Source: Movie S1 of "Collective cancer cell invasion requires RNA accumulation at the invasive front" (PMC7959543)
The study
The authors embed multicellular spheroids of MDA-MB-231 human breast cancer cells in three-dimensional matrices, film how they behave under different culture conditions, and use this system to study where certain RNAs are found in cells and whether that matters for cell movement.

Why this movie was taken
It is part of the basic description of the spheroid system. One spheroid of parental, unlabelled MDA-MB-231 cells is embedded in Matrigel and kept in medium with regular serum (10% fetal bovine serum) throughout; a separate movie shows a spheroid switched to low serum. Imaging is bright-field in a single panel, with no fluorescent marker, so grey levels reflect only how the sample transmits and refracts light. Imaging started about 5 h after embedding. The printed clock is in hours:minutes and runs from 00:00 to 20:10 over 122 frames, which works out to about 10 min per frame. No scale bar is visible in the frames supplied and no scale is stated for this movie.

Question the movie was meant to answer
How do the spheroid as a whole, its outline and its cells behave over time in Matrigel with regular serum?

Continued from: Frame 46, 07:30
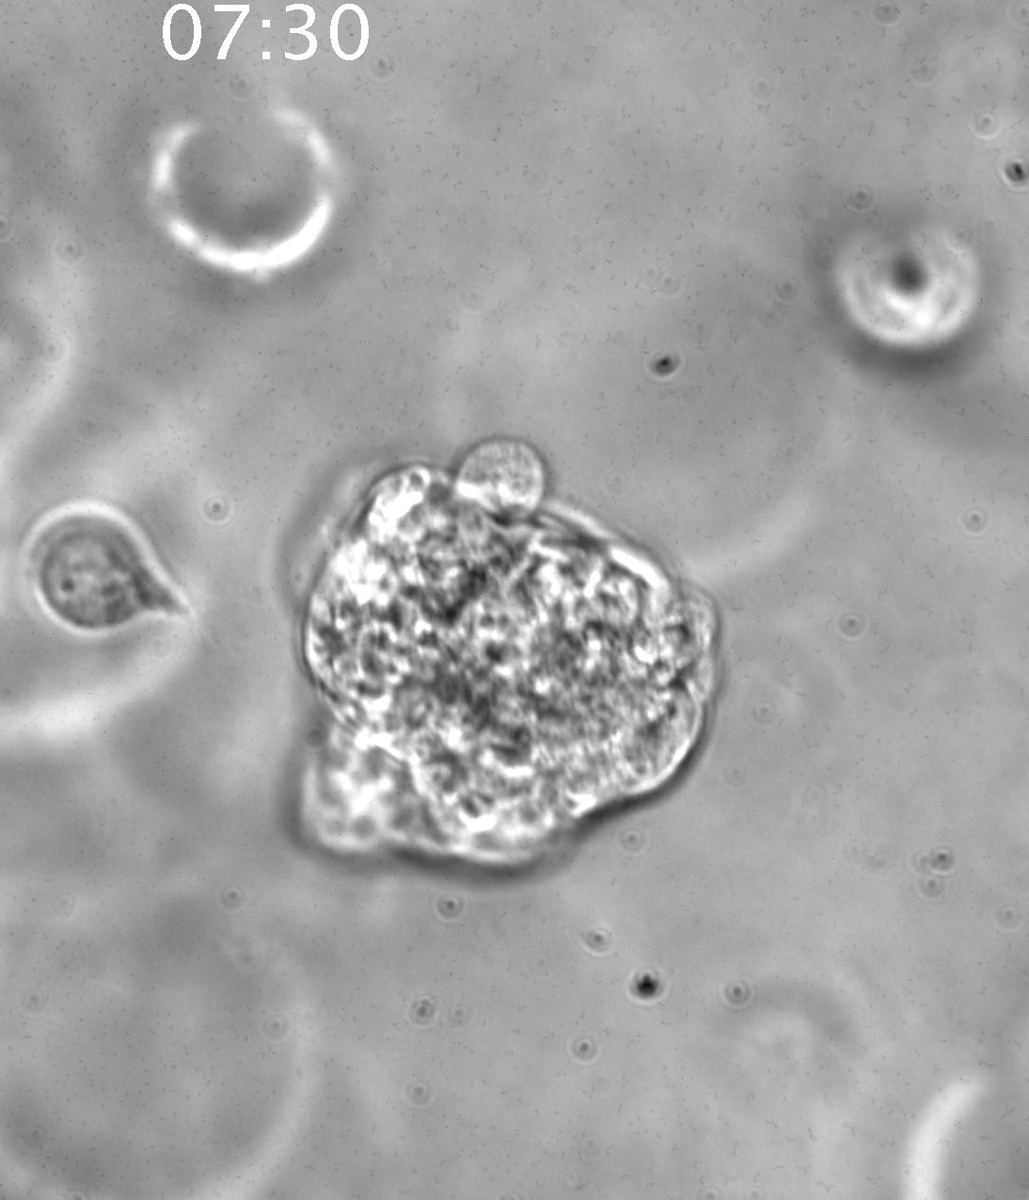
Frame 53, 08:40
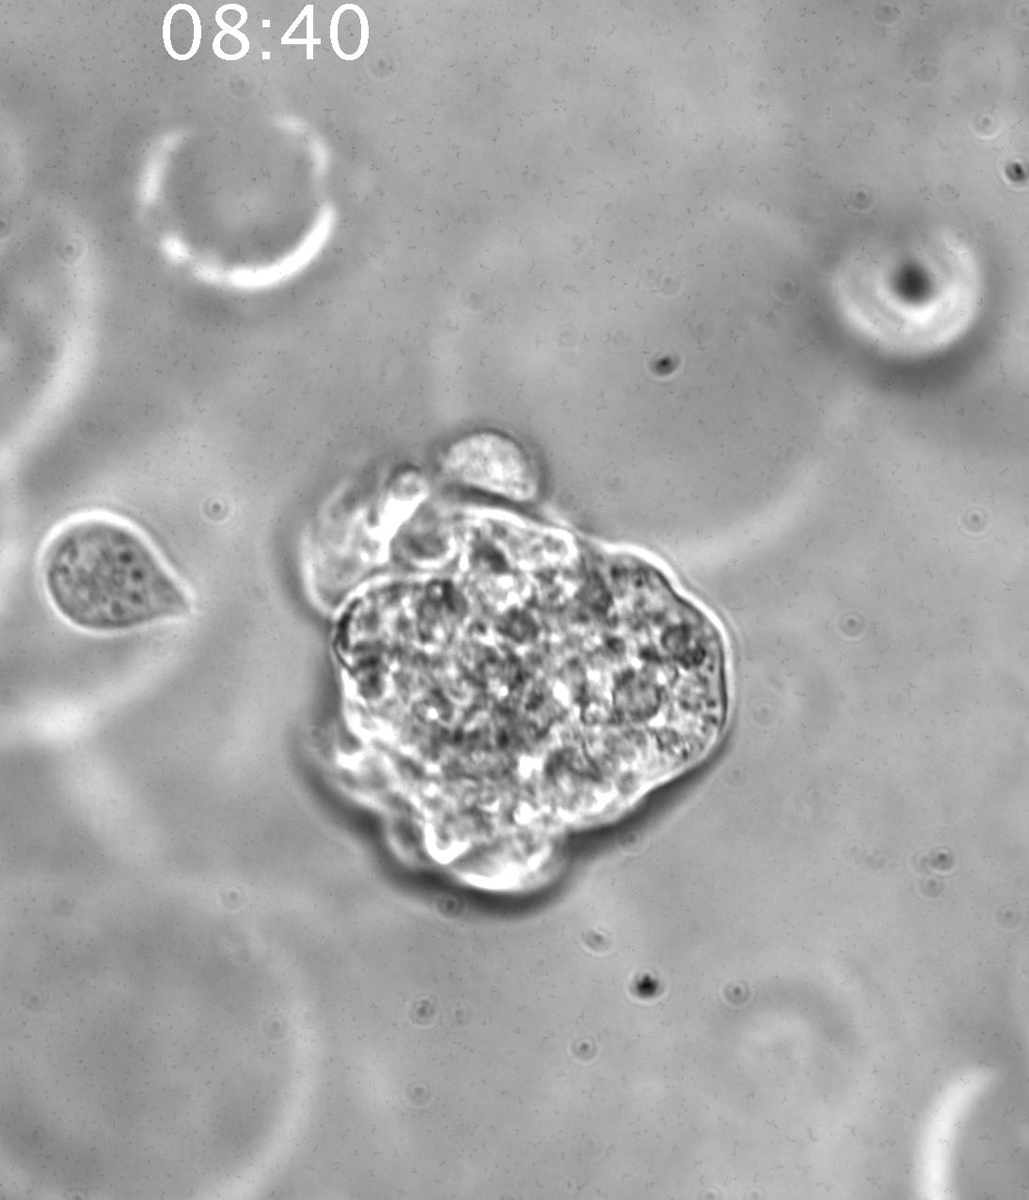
The spheroid goes on reshaping its rim, and the dome beside the upper lobe now looks more like a loosely attached cell than a bleb. It flattens against the mass, brightens, and by 08:30 a dark cleft undercuts it. It has lasted well over an hour without dividing or retracting, which weakens the mitotic and bleb readings, though it may still be joined to the mass at another depth.

On the flank away from the neighbour, a granular bulge swells from 07:40 to 08:00 behind a clear margin, then joins a broad, smooth contour by 08:20. Rounded bodies inside, probably nuclei or vacuoles, become distinct as it spreads. On the opposite flank, a clear bulge at 08:00 is gone by 08:20, as expected of a bleb.

The upper lobe's outer side gains a blurred outgrowth, while the lower lobe briefly merges, then turns ragged. The neighbour remains a tapered teardrop. No cell invades the gel.

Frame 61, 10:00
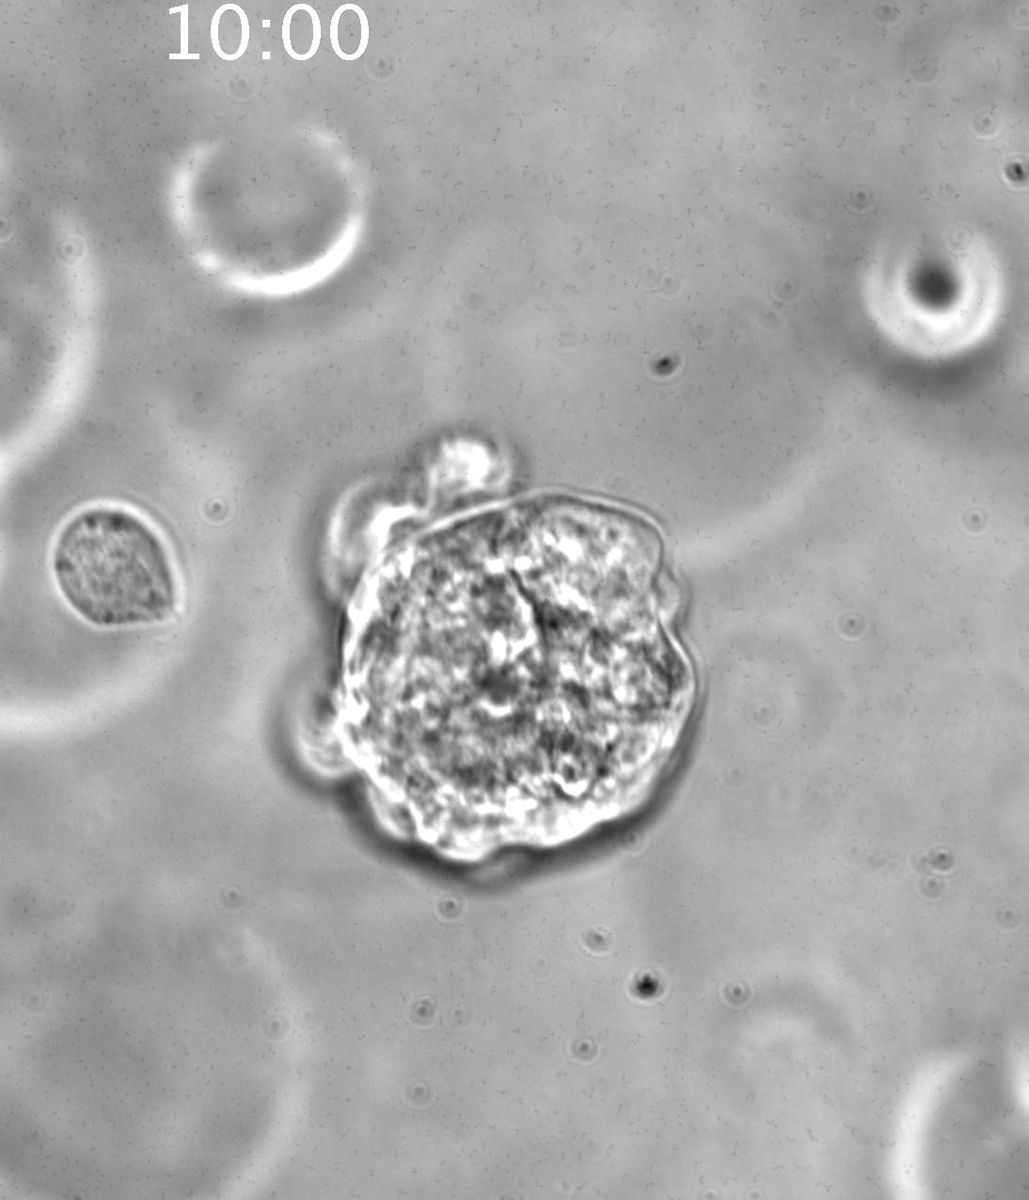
The spheroid draws its main mass into a nearly round shape, as it did around 05:00, taking in its projecting flanks while still deforming locally. The flank away from the neighbour spreads as a broad, sparsely granular margin by 09:10, and a clear bulge swells on its shoulder at 09:20. By 09:30 granular cytoplasm fills the bulge and it merges into the contour, much as a bleb or short-lived lobe would. That flank then retracts, leaving a small notch at 10:00. The lower lobe is also absorbed, mostly by 09:20. Cortical actomyosin tension and cells spreading over one another probably drive the rounding, though turning through depth could contribute.

A continuous edge now passes beneath the dome and the blurred outgrowth beside it, which supports their being loosely attached cells outside the compact mass. A new rounded bulge persists on the side facing the neighbour, and a dark internal cleft shows that cells remain incompletely joined. The neighbour shortens its tapered process to a blunt corner, so its traction was not sustained. No cell invades.

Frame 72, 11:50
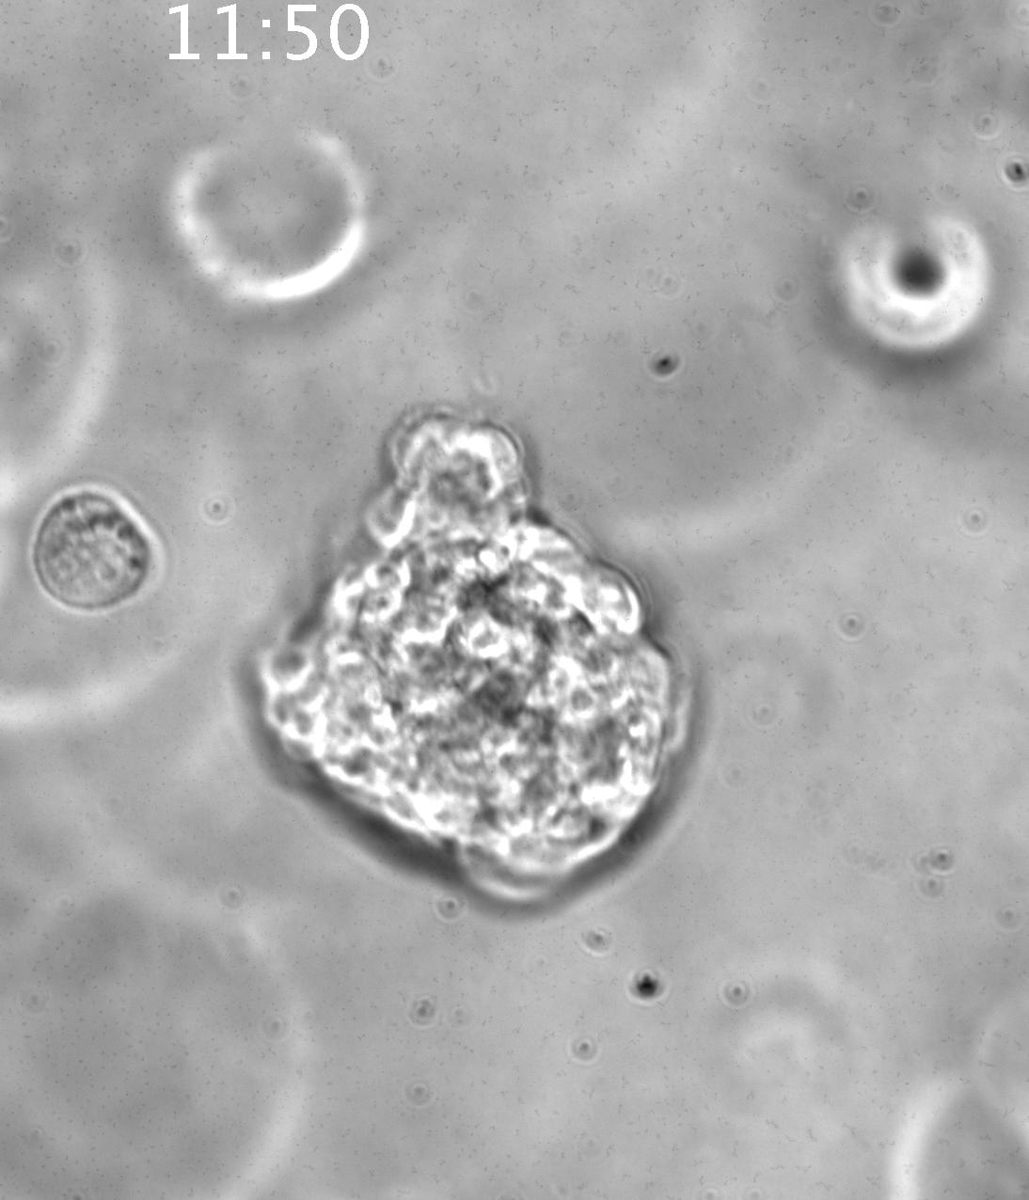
The spheroid loses its compact form within about 40 minutes, so the rounding at 10:00 was another passing state. At first it keeps a nearly continuous edge: a clear bulge away from the neighbour at 10:20 is absorbed by 10:40, while the flank facing the neighbour broadens. Between 11:10 and 11:30 the opposite flank draws in, and by 11:50 the outline is angular and knobbly, probably as cells raise cortical tension and round up against weak junctions. Rounded, bright-edged compartments also stand out across the mass, but these report cell rounding less safely: the focal level has shifted over the hours, as separate cells nearby show, and cells slightly out of focus refract into bright rims.

The dome and its neighbouring outgrowth enlarge into a knob, and the edge that separated them from the mass is lost by 11:50. These cells therefore appear to be rejoining rather than leaving, unless the overlap is only in depth. The corner facing the neighbour carries small rounded lobes, possibly blebs.

The neighbour loses its corner at 10:30, briefly regains it at 11:00, and is a sphere by 11:30. Its body also backs away from the spheroid by about a fifth of its diameter, as expected if it let go of the matrix it had been pulling on; mitotic rounding is less likely but not excluded. No cell invades.

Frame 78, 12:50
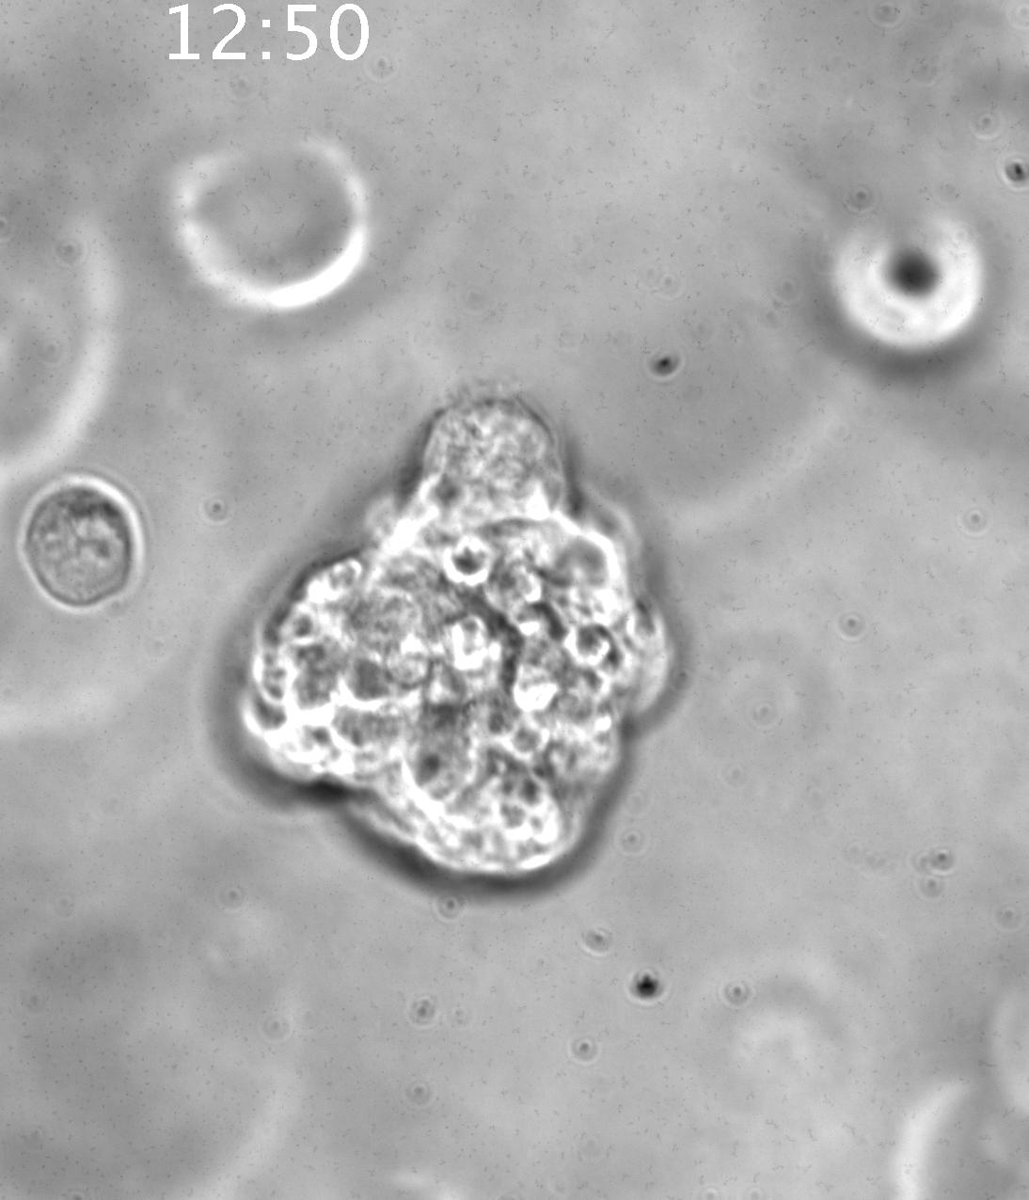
The spheroid is dividing into several bulging lobes rather than compacting again, while its cells remain one mass. It keeps a fairly continuous lower edge until 12:10. By 12:20 a lobe swells on the flank facing the neighbour and a notch opens beneath it, which persists through 12:50; the opposite flank also becomes indented. Groups of cells probably contract and round up together because adhesion between groups is weak. By 12:50 a dark cleft crosses the interior and rounded compartments stand out, as expected if cells separate, though some small bright-edged ones could be vacuoles or blebs.

The upper knob changes from knobbly to a smoother, finely granular dome with a faint frayed fringe, possibly fine protrusions gripping the matrix. A bright border returns across its base by 12:20 and again at 12:50, so I called its rejoining too early. It does not advance far into the gel.

The neighbour briefly regains a small corner around 12:30–12:40 and has not divided, which weakens the mitotic-rounding explanation. No cell escapes.

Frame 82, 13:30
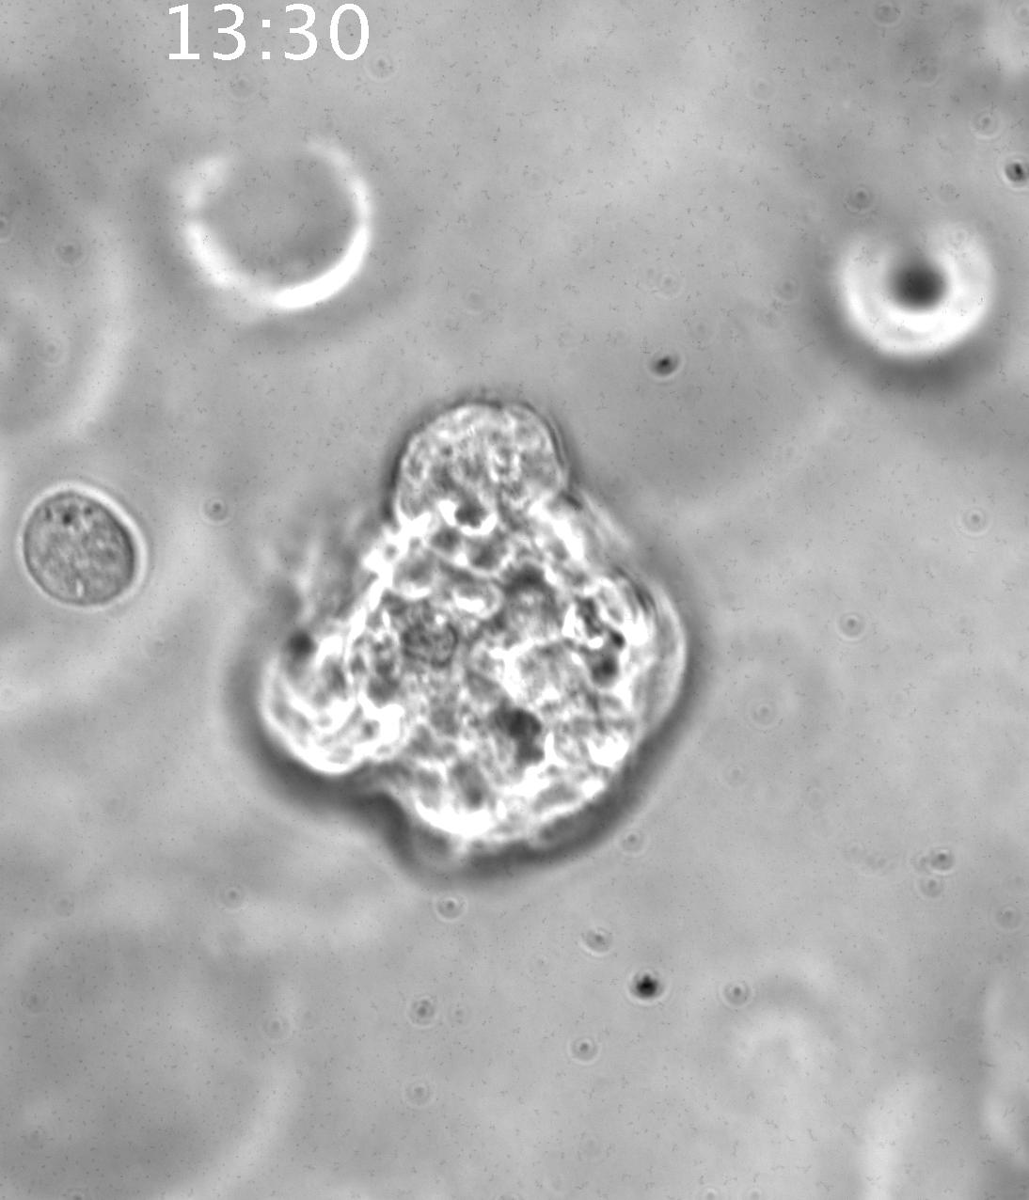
The spheroid loosens on the flank facing the neighbour while its opposite flank re-forms a smooth margin, so the lobing I described at 12:50 is partly reversible. The lobe facing the neighbour narrows and stands apart by 13:10, with notches on both sides. Above it, a blurred, streaky outgrowth appears by 13:10 and reaches further into the gel by 13:30. It may be protrusions pulling on matrix or a cell spreading at another depth; it is not yet invasion.

The opposite flank is knobbly until 13:10, then spreads a sparsely granular edge that fills its notch. Small clear bulges appear on the lower rim at 13:00–13:10 and are largely absorbed by 13:30, probably slow blebs or short-lived lobes. The internal cleft is gone by 13:00, so the cells beside it had not separated for good.

The upper dome rounds and widens as its frayed fringe fades, suggesting cortical tension outweighs matrix grip. The neighbour stays rounded and undivided.

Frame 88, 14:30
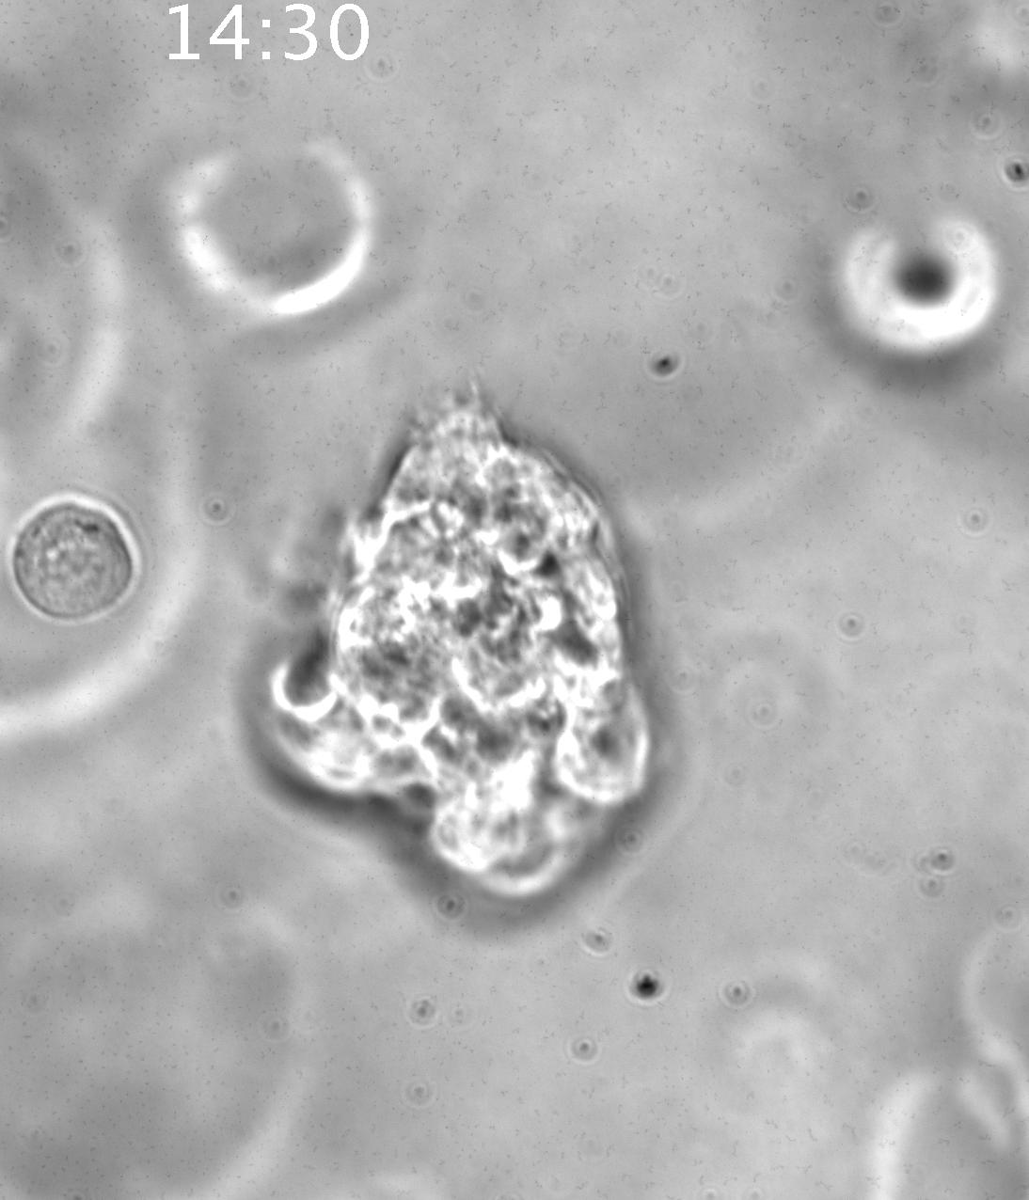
The spheroid elongates into a tapered mass, drawing in its sides while extending at both ends. The smooth flank away from the neighbour retracts, most clearly after 14:00, while a rounded, partly clear lobe emerges at the lower pole from 14:00 and persists. Contraction across the waist probably pushes cells or cytoplasm toward the poles, though turning through depth could also change the profile.

The upper dome narrows into a cone, and its shoulders merge with the mass by 14:30, suggesting that its cells are rejoining. Fine spikes appear at its tip from 14:10 and are a fringe by 14:30. They reach slightly past the dome's earlier edge, favouring new matrix-probing protrusions over retraction fibres alone. My 13:30 inference that tension outweighed grip held only briefly.

The streaky outgrowth facing the neighbour sharpens into a lobe by 13:50–14:00, then shrinks to faint remnants without invading. The neighbour briefly forms a small corner, then rounds again, undivided.

